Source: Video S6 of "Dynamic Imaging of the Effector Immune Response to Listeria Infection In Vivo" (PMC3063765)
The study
The authors use confocal intravital microscopy of the intact, blood-perfused spleen of anaesthetised mice to film immune cells in the subcapsular red pulp during infection with the intracellular bacterium Listeria monocytogenes.

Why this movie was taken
It examines blood flow at sites of bacterial growth (foci) 48 hours post infection (p.i.). LysM-EGFP (green) marks myelomonocytic cells, i.e. neutrophils and monocytes, which cannot be told apart by EGFP in infected mice. Lm-RFP (red) is Listeria making TagRFP from the actA promoter, on only once bacteria enter the cytosol. Alexa-647 10 kDa dextran (blue), injected intravenously during filming, briefly marks flowing blood. According to the caption, mice got 0 or 125 µg RB6-8C5 (anti-Gr-1, used at this dose to deplete neutrophils) 5 h before infection. The opening frame shows all three colours, the closing frame dextran only; which treatment each shows is not labelled there. The file probably joins several clips, so the clock (0 to 14 min 30 s) may restart. Scale bar 50 µm.

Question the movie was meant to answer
How does blood-borne dextran distribute over time in and around Listeria foci, and does this differ with RB6-8C5 treatment?

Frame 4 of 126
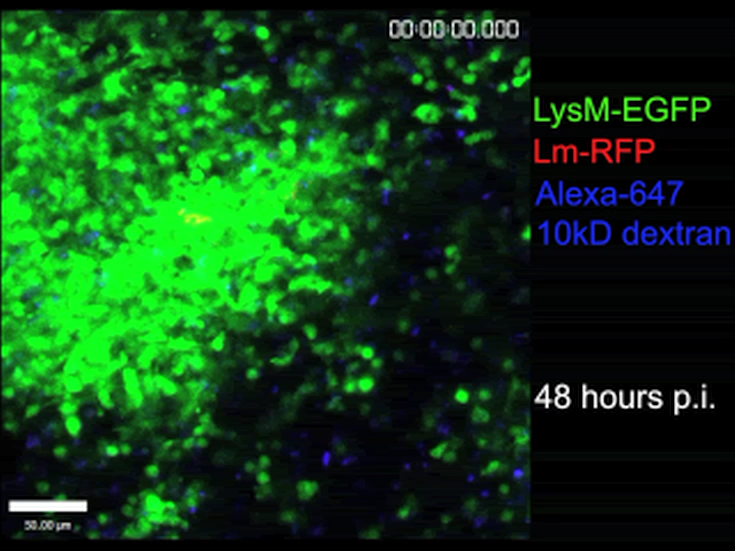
The red pulp is the spleen's blood filter. Much of its blood leaves the arterioles into open cords, percolates past macrophages and other leukocytes, and re-enters the circulation through slits in the venous sinuses. That slow passage helps phagocytes catch blood-borne *Listeria*, but bacteria that escape into a host cell's cytosol can multiply and seed a focus. The injected dextran will test whether blood still reaches such a focus. At 10 kDa it is small enough to leak into tissue and to be cleared quickly by the kidney, so its arrival and fading should report perfusion.

The opening title names this mouse as untreated, so its neutrophils and monocytes are both available. At 48 hours these myelomonocytic cells have massed into a swarm roughly 220 by 110 µm, so tightly packed that their EGFP merges at the core, while rounder, separate cells lie in the surrounding pulp. In the same study's uninfected spleen such cells are only scattered. Lm-RFP in a small patch within the core, with a fainter trace near the edge, marks bacteria that have reached the cytosol; the overlap with EGFP cannot show which cell type holds them. Dextran-channel signal is limited to scattered specks, with no filled blood spaces, so the bolus has probably not arrived; the specks may be autofluorescence or dye taken up earlier.

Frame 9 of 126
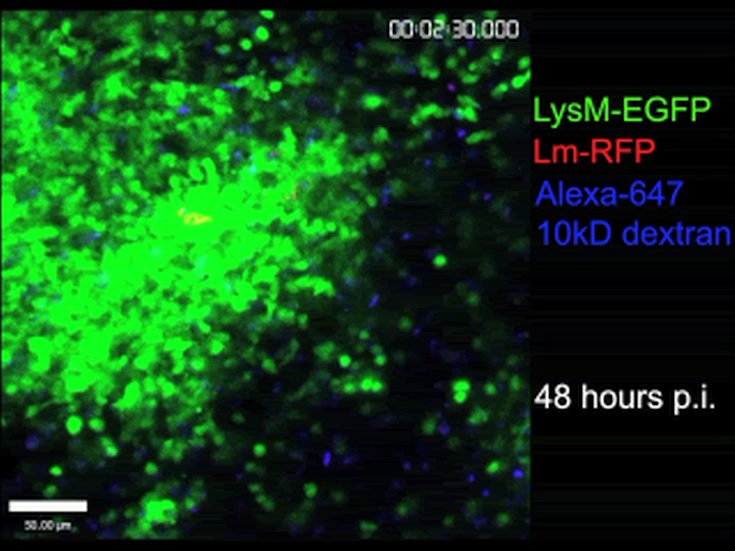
The myelomonocytic cells keep the swarm in place while remaining active within it. At its upper border, cells extend into finger-like shapes over the last minute or so, and a small dark gap in the core fills with EGFP. This is what crawling cells do, probably held near the bacteria by local chemoattractants and adhesion. In the looser pulp, rounded cells appear, vanish or shift between half-minute samples, so some may be crawling through the optical plane and others carried by blood; this sampling cannot separate the two.

The main Lm-RFP patch keeps its place and shape. ActA-driven bacteria can move within cells at micrometres per minute, but single bacteria are not resolved here, so only net spread of the patch is excluded.

Dextran still has not arrived. The larger specks stay in the same places for 2.5 minutes, which rules out flowing plasma and favours stationary autofluorescent or dye-laden cells, perhaps red pulp macrophages. This interval is therefore a pre-injection baseline, and perfusion of the focus remains untested.

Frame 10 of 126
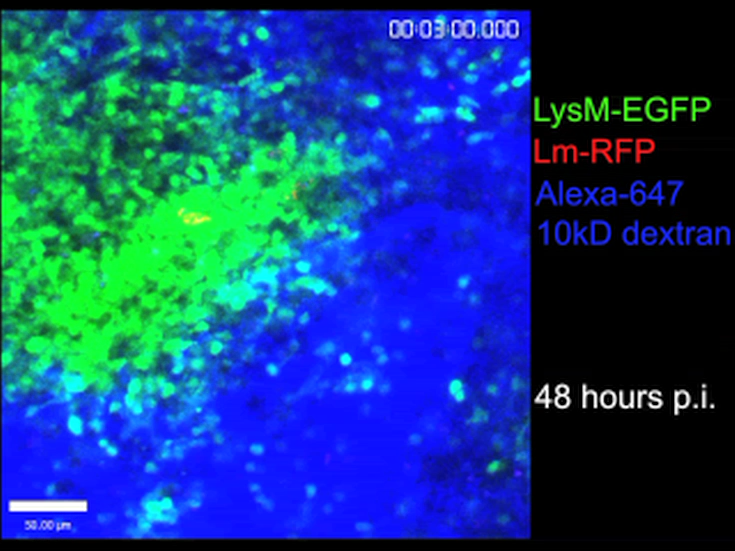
Blood plasma now floods the red pulp but largely bypasses the focus. Between 2:30 and 3:00 the dextran bolus arrives and fills the pulp beside and below the swarm, while the core holding the main Lm-RFP patch stays nearly dextran-free. Strong EGFP alone does not explain this, since dark gaps between the packed cells, and in the pulp above, also remain unfilled. Tracer reaches the swarm's margin, where it overlaps with EGFP cells; within 30 seconds this is more likely surrounding plasma than uptake.

The massed cells, clotting or damaged vessels may be obstructing flow, but one time point cannot separate blockage from slow filling. Perfusion is also patchy away from the swarm, with dimmer areas near the lower right.

Several EGFP cells, including a touching pair, stay in place as plasma arrives, so they are probably adherent or in the tissue. Two stationary specks now show a reddish component within the dextran, which favours broad autofluorescence over earlier dye uptake.

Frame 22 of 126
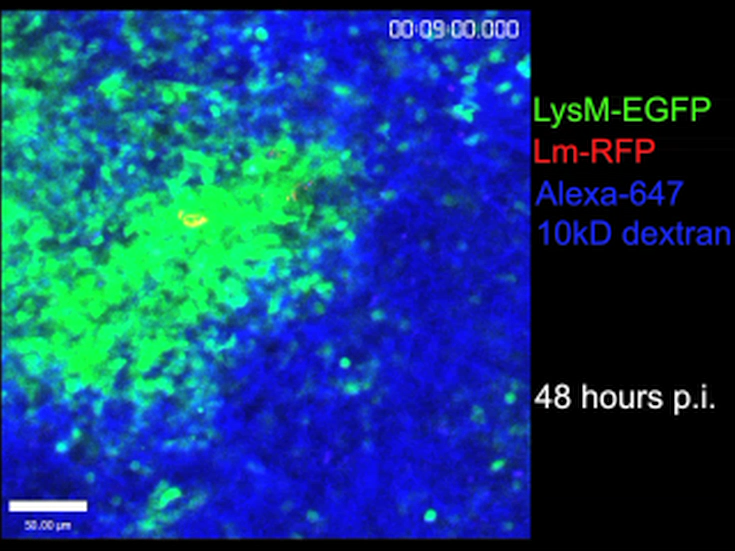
The dextran pulse peaks and then washes out, showing that the red pulp around the focus is perfused while the core receives less tracer. Between 3:00 and 4:00 plasma fills much of the pulp above the swarm and the dim area at lower right, so those areas were filling late, not blocked. The core gains only a weaker dextran tint, which could be limited seepage between packed cells or light from adjacent planes.

From about 6:00 the signal falls, probably as blood flow washes tracer out and the kidneys clear it. By 9:00 dark, cell-sized gaps reappear in the pulp. The core has dimmed along with the pulp rather than accumulating tracer later, but still holds roughly two-fifths of the pulp's signal. EGFP cells at the lower margin also lose dextran overlap, supporting surrounding plasma rather than lasting uptake.

The myelomonocytic cells keep rearranging, with those at the upper border forming an open ring. The main Lm-RFP patch brightens and reshapes into a small ring without spreading, through rearrangement of bacteria in host cells or a slight change in focal plane. Restricted perfusion therefore persists in a living swarm, but its cause is unresolved.

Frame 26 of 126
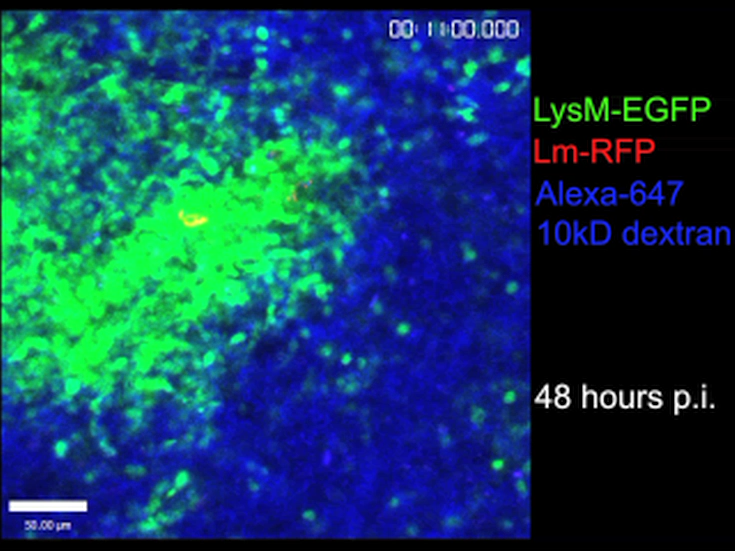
Plasma tracer keeps clearing from the red pulp, and the packed core of the focus still shows no delayed filling. From 9:00 to 11:00 the dextran dims across the surrounding pulp, including a brighter strip beside the swarm, but stays well above baseline. Washout and renal clearance probably continue, with some of this small dextran perhaps lingering in tissue. Eight minutes after arrival, the absence of a late rise makes simple slow filling less likely. A weak inflow could still be missed as the plasma level falls, and blockage remains unproven.

In the pulp outside the swarm, one EGFP cell brightens from faint to sharp between 9:00 and 10:00 and then holds its place, so it probably moved into the optical plane and is adherent or in the tissue. A rounder neighbour briefly elongates at 9:30 without travelling far, as a living, attached cell might. Neither behaves like a cell carried by blood. The main Lm-RFP patch shows no net spread.

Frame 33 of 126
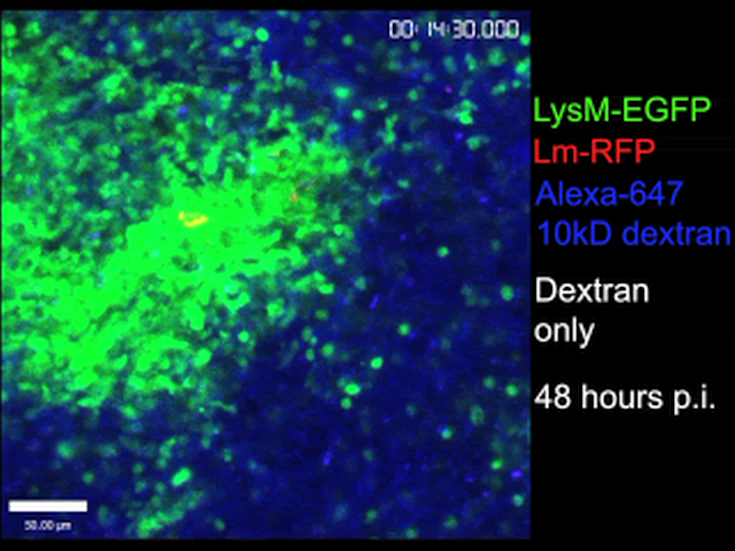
The red pulp keeps clearing the tracer, and the packed core finishes this sequence without a visible late rise, about 11.5 minutes after the bolus arrived. From 11:00 to 14:30 dextran falls gradually throughout the surrounding pulp, leaving a weak diffuse signal, probably residual plasma tracer plus some that leaked into tissue. Small, sometimes elongated specks hold their places and stand out as plasma dims, as expected of autofluorescent or dye-retaining material rather than flow.

Myelomonocytic cells stay active: in the pulp beyond the swarm, an elongated cluster extends a thin process by 13:30–14:00 and has largely drawn it in by 14:30, without leaving its site, so these cells are probably anchored. A rounded cell comes into view nearby at 14:30, by crawling into the plane or by blood delivery. The main Lm-RFP patch shows no net spread.

A 'Dextran only' label now appears while all three signals remain, so it probably announces a single-channel replay of this untreated mouse.

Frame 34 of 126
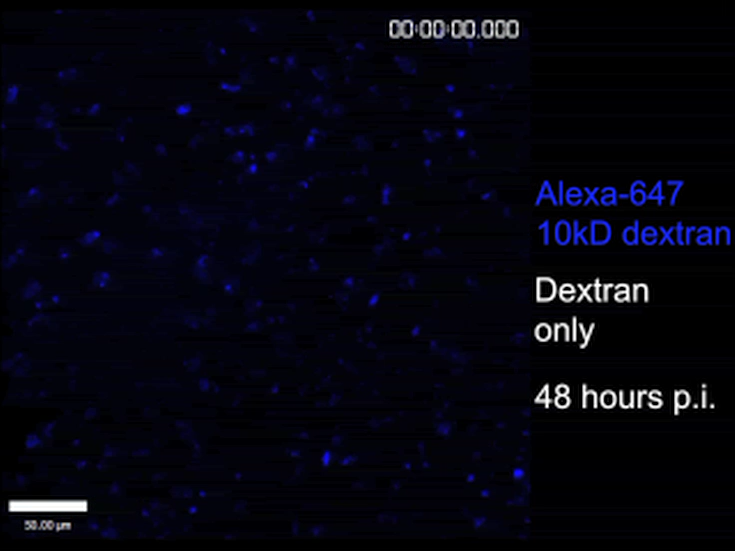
This is the same patch of spleen before plasma tracer arrived, not a later or differently treated one. The clock is back at 0:00, and many specks match the positions of those at 14:30, so no new change is shown. Without EGFP, some specks appear as brighter granules inside dim bodies about 10 µm wide, as expected of resident phagocytes, perhaps red pulp macrophages holding autofluorescent pigment from digested red cells.

Several lie within the swarm and match pale spots still there at 14:30, so those spots were not dextran entering the core. Their visibility also shows that far-red light can escape the core, so its lack of tracer is unlikely to be purely optical. The surrounding pulp is nearly black here, confirming that the weak diffuse signal at 14:30 was residual tracer. The single-channel replay can now test core filling without EGFP masking, but gives no treatment comparison.

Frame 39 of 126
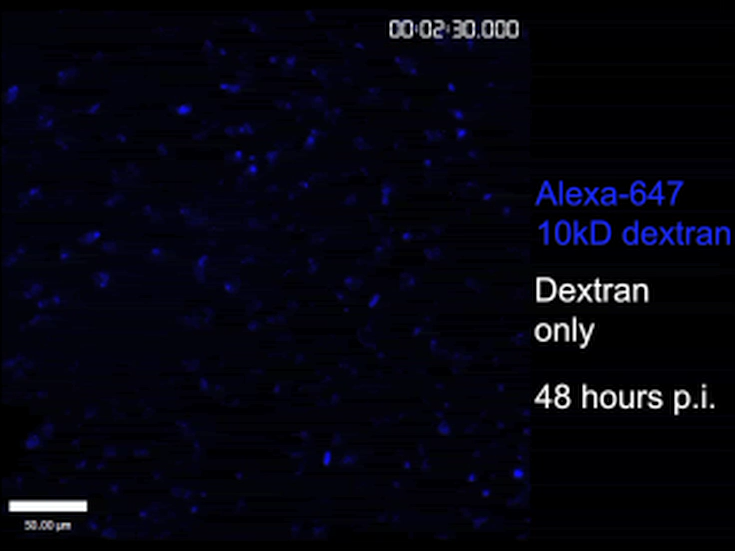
The red pulp is still in its pre-injection state: from 0:00 to 2:30 no blood space fills and the background stays nearly black in the pulp and only slightly above that where the swarm lies. This replays the baseline already described.

Nearly all the bright granules keep their positions, with small changes in brightness that probably reflect slight movement of granules or tissue through the optical plane. That persistence supports material held inside resident phagocytes, though this channel alone cannot separate autofluorescent pigment from dye. The few faint bodies that come and go are too weak to count as arriving cells.

The packed myelomonocytic cells leave at most a very faint haze here, so EGFP contributes little to the dextran channel. Any broad rise inside the focus after the bolus should therefore report tracer, or its out-of-focus light, rather than EGFP bleed-through.

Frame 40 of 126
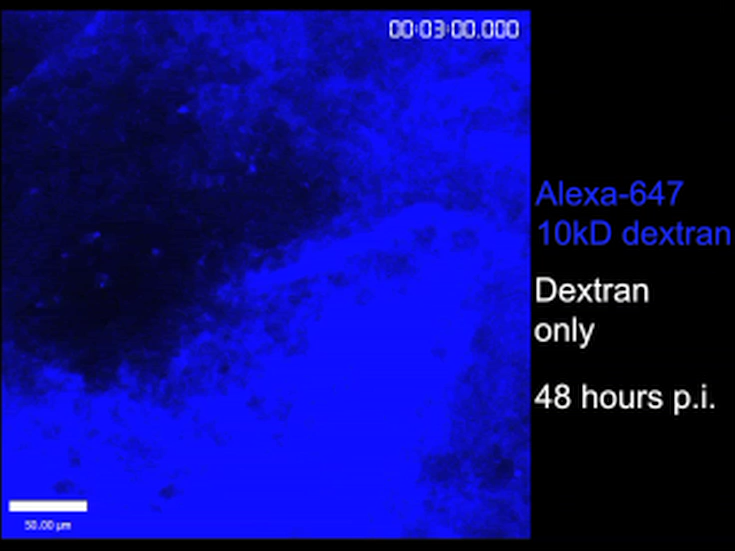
Blood plasma again floods the red pulp and stops short of the focus. This replays the 2:30–3:00 arrival, now without EGFP to mask it. The core is nearly as dark as before injection, over roughly 200 µm and out to the edge of the field, while its stationary granules stay visible. Dextran is therefore truly scarce there at this moment, rather than hidden by EGFP.

The boundary is biologically uneven. Toward the lower pulp it is lacy, with plasma outlining dark, cell-sized bodies over a few tens of micrometres, as if tracer seeps between packed cells and then fails to go deeper. Above the core it fades more gradually, in pulp that earlier filled by 4:00. A smooth-edged, plasma-filled strip skirts the margin, perhaps a venous sinus carrying blood past the focus.

Isolated dark bodies about 10 µm wide within the bright pulp are probably cells that exclude dextran, so the tracer is mostly extracellular. Saturation hides any differences in flow there, and the cause of exclusion from the core remains open.

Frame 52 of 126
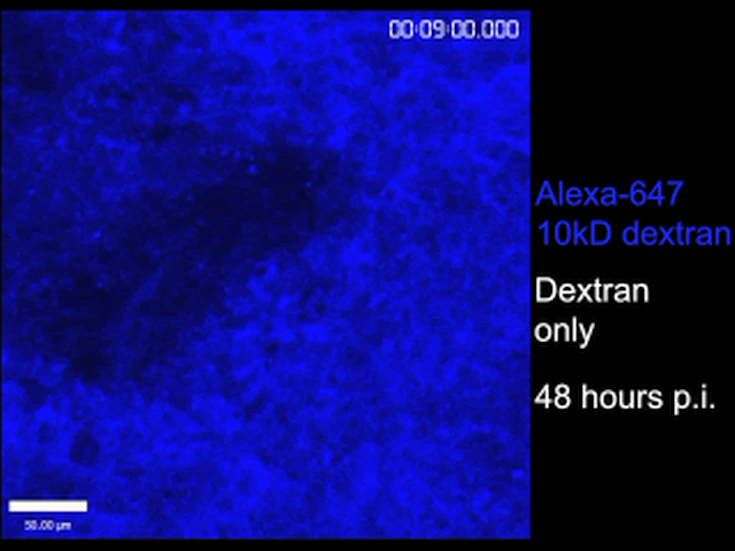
Blood delivers tracer to most of the red pulp within a minute, but the core of the focus fills later and only partly. By 4:00 the nearly empty area of 3:00 has shrunk to a tracer-poor band roughly 50–70 µm wide and 200 µm long. Much of the initial exclusion on the upper side was therefore slow filling, while the band's low filling persists through the peak. Its signal climbs until about 5:00 and then falls with the pulp; at 9:00 it is still about two-fifths of the pulp's, though light from nearby planes may supply part of this.

A narrow streak tens of micrometres long emerges within the band from 3:30, peaks near 5:00 and then dims, while staying about half again as bright as the core beside it. Its sharp outline favours tracer in this plane, perhaps in a thin vessel or a gap between packed cells. Because it rises and falls with the plasma, exchange or drainage is more likely than trapping.

Perfusion is thus reduced but probably not abolished. In liver, *Listeria* foci filled with myelomonocytic cells also exclude 10 kDa dextran, with disrupted sinusoids (PMC5958313); here compression by packed cells, clotting and vessel damage all remain possible.

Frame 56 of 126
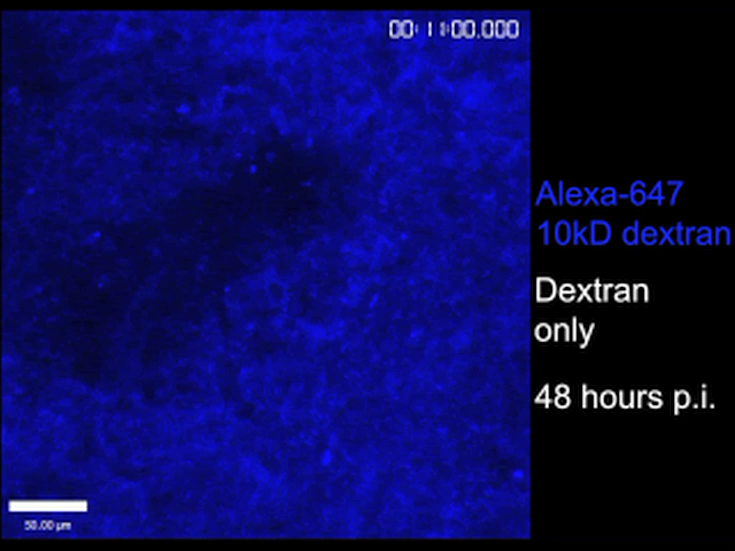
The perfused red pulp and the core of the focus lose tracer together, so the core stays poorly filled while the absolute difference between them narrows because plasma outside clears, not because blood enters. From 9:00 to 11:00 dextran falls steadily across the pulp, including the initially bright region below the swarm, and no delayed rise appears in the core even without EGFP masking it. The core's share of the pulp signal hardly changes, staying a little above two-fifths. The streak inside the core dims too but can still be made out at 11:00, supporting exchange or drainage of the little tracer that got in.

Clearance is uneven. Patches beside the swarm and in the upper pulp stay brighter, probably because local blood volume, transit speed or leakage into tissue differs. By 11:00 tracer outlines a dark body about 10 µm wide near the swarm's margin, consistent with dextran around a cell rather than inside it. Small elongated specks emerge as the background dims; at least one holds its place for 30 seconds, favouring dye-retaining or autofluorescent material over flowing plasma.

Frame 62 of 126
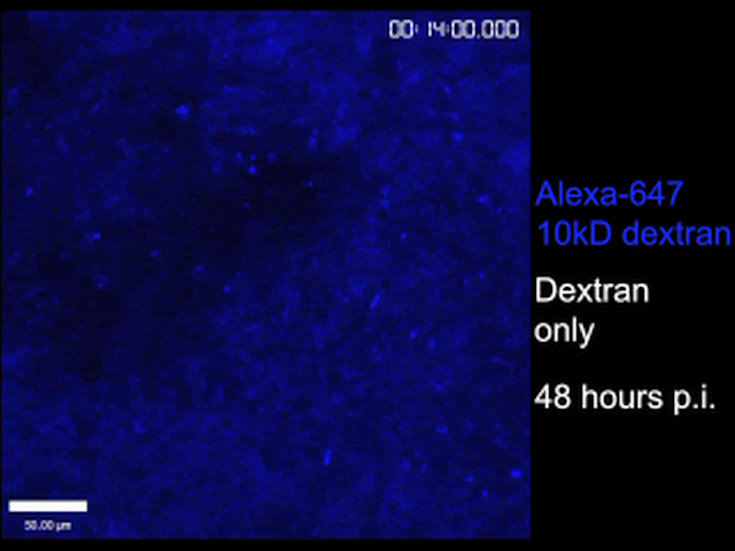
The red pulp continues to lose tracer, and the core of the focus still shows no late filling 11 minutes after the bolus arrived. Dextran falls throughout the pulp, apparently most before about 12:30 and more slowly afterward, as would be expected if plasma clears first and dye that leaked into tissue drains later. The core remains the darkest region, but its edge is now blurred because the pulp outside has dimmed toward it. This weak late contrast does not mean that perfusion has recovered.

Granules in and around the core, and elongated bodies in the pulp, stay sharp and in place for the full three minutes. Loss of focus therefore cannot explain the dimming. More specks stand out in the pulp beyond the swarm from about 12:00 and then hold position, probably unmasked by the falling background. New dye uptake by phagocytes or sinus-lining cells remains possible, but none clearly keeps brightening.

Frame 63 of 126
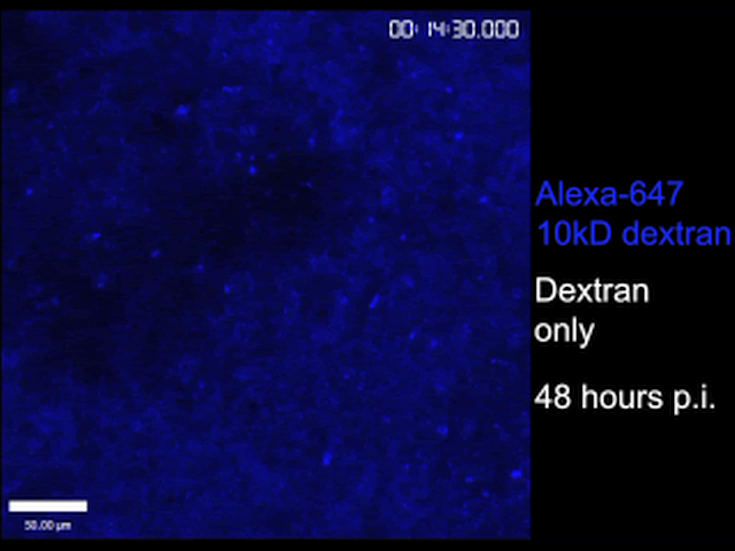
The red pulp is still losing tracer slowly in the last half-minute, ending this replay with the focus core the tracer-poorest region, 11.5 to 12 minutes after the bolus arrived. Dextran falls by a few per cent in the pulp and in the core alike, beneath a fine mottling that shifts between samples. That fits residual dye draining from tissue while the little left in plasma continues to clear.

The main granules at the core's edge and the elongated body in the pulp hold their places, again as expected of material held in resident cells. At this low plasma level the lack of late filling says little about current flow. The case for restricted perfusion rests on the poor filling at the peak. Without a labelled comparison, neither the cause nor any effect of RB6-8C5 can be judged yet.

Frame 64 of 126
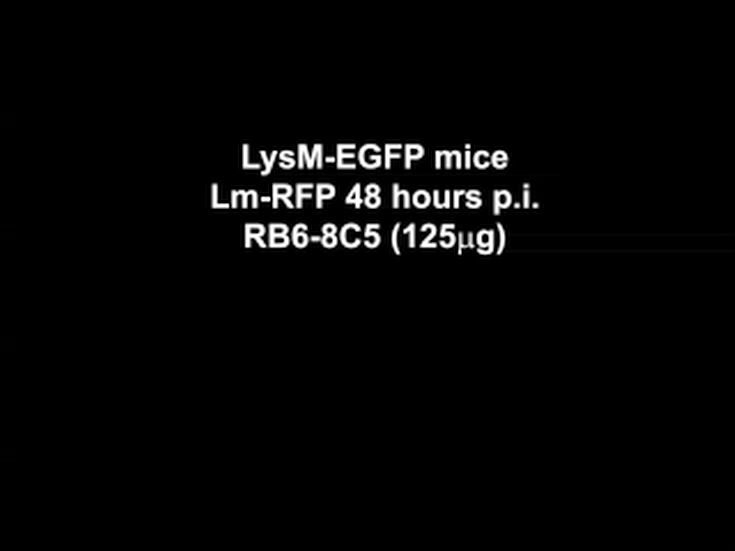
No tissue is shown here, so the spleen's state cannot be read. A title card introduces a mouse given 125 µg RB6-8C5, also at 48 hours; the preceding focus was titled untreated. The dense swarm and poorly perfused core therefore formed with neutrophils available.

RB6-8C5 binds Ly6G and also Ly6C, and in other work it removed neutrophils and part of the monocyte population (PMC4220669), so EGFP cells of both kinds may be reduced here. If packed myelomonocytic cells obstruct the cords, dextran should fill the next focus more readily. If the core still excludes tracer, other cells, clotting or vessel damage become more likely.

The test is not clean: in liver listeriosis, mice lacking these cells or fibrinogen do not form foci and succumb to overwhelming infection (PMC5958313), and heavy growth could itself damage vessels. Some EGFP cells may also remain, as spared monocytes or newly released neutrophils. With apparently one focus per treatment, any difference will be suggestive only.

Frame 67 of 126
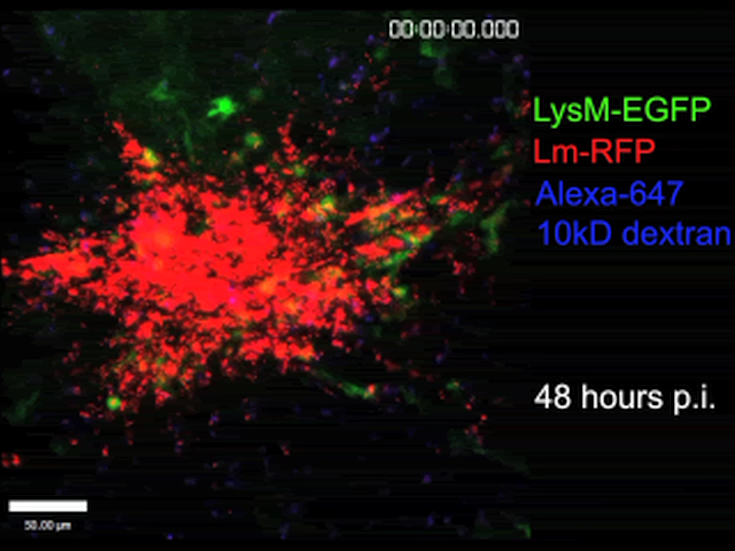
In this RB6-8C5-treated mouse, *Listeria* has multiplied into a focus roughly 250 µm across, while few myelomonocytic cells surround it. This reverses the first focus, where a dense EGFP swarm held a small Lm-RFP patch. Because the reporter needs cytosolic entry, the merged core points to many heavily infected cells, though stable TagRFP could also linger in dead bacteria. The ragged fringe of small puncta fits ActA-driven spread into neighbouring cells, and the streaks tens of micrometres long may be infected elongated cells or bacteria following sinuses or stroma.

The sparse EGFP cells fit depletion of neutrophils and perhaps monocytes, leaving growth less restrained. Bright RFP could hide some within the core, and the few overlaps cannot show whether those cells are infected.

Dextran-channel specks again suggest a pre-injection baseline. Poor filling here would show that a dense EGFP swarm is not required to restrict flow; good filling would favour a role for the swarm.

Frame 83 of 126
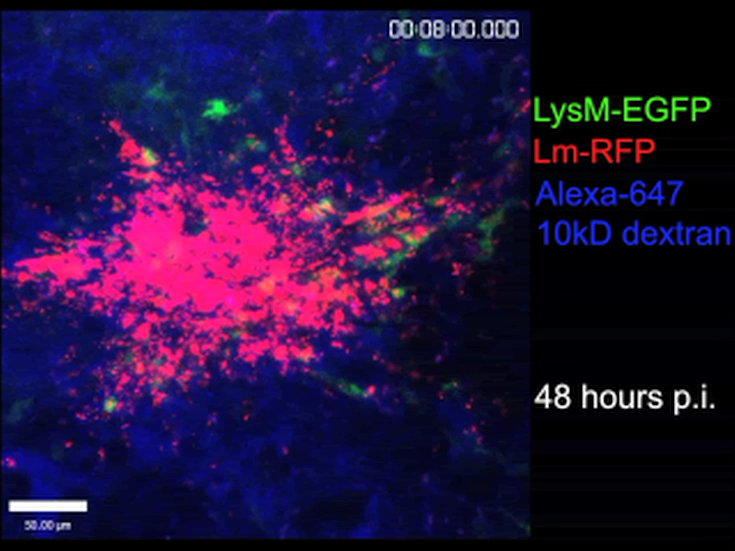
In this RB6-8C5-treated mouse, blood reaches the pulp through a few channels first, and tracer then spreads slowly into the tissue and apparently into the focus. At 2:00 dextran appears in sharp spaces beside, above and below the focus, branching further by 2:30, probably venous sinuses or small vessels. Several dim within a minute or two and then brighten and dim again between half-minute samples, suggesting intermittent flow or uneven delivery. Meanwhile a diffuse signal builds until 8:00, as expected if dextran leaks or percolates through the pulp.

The Lm-RFP-rich core gains dextran-channel signal steadily too, keeping pace with the neighbouring pulp until about 5:30 and clearly exceeding it by 8:00. Constant RFP bleed-through cannot explain a rise from baseline, though out-of-focus light may contribute. Filling is uneven, with the pulp at lower right staying poorer.

Unlike the first focus, this core shows no obvious exclusion, which supports a role for the dense myelomonocytic swarm in restricting entry. Slow accumulation does not prove brisk flow, however. The sparse EGFP cells mostly hold their places, no swarm forms, and the Lm-RFP mass does not spread.

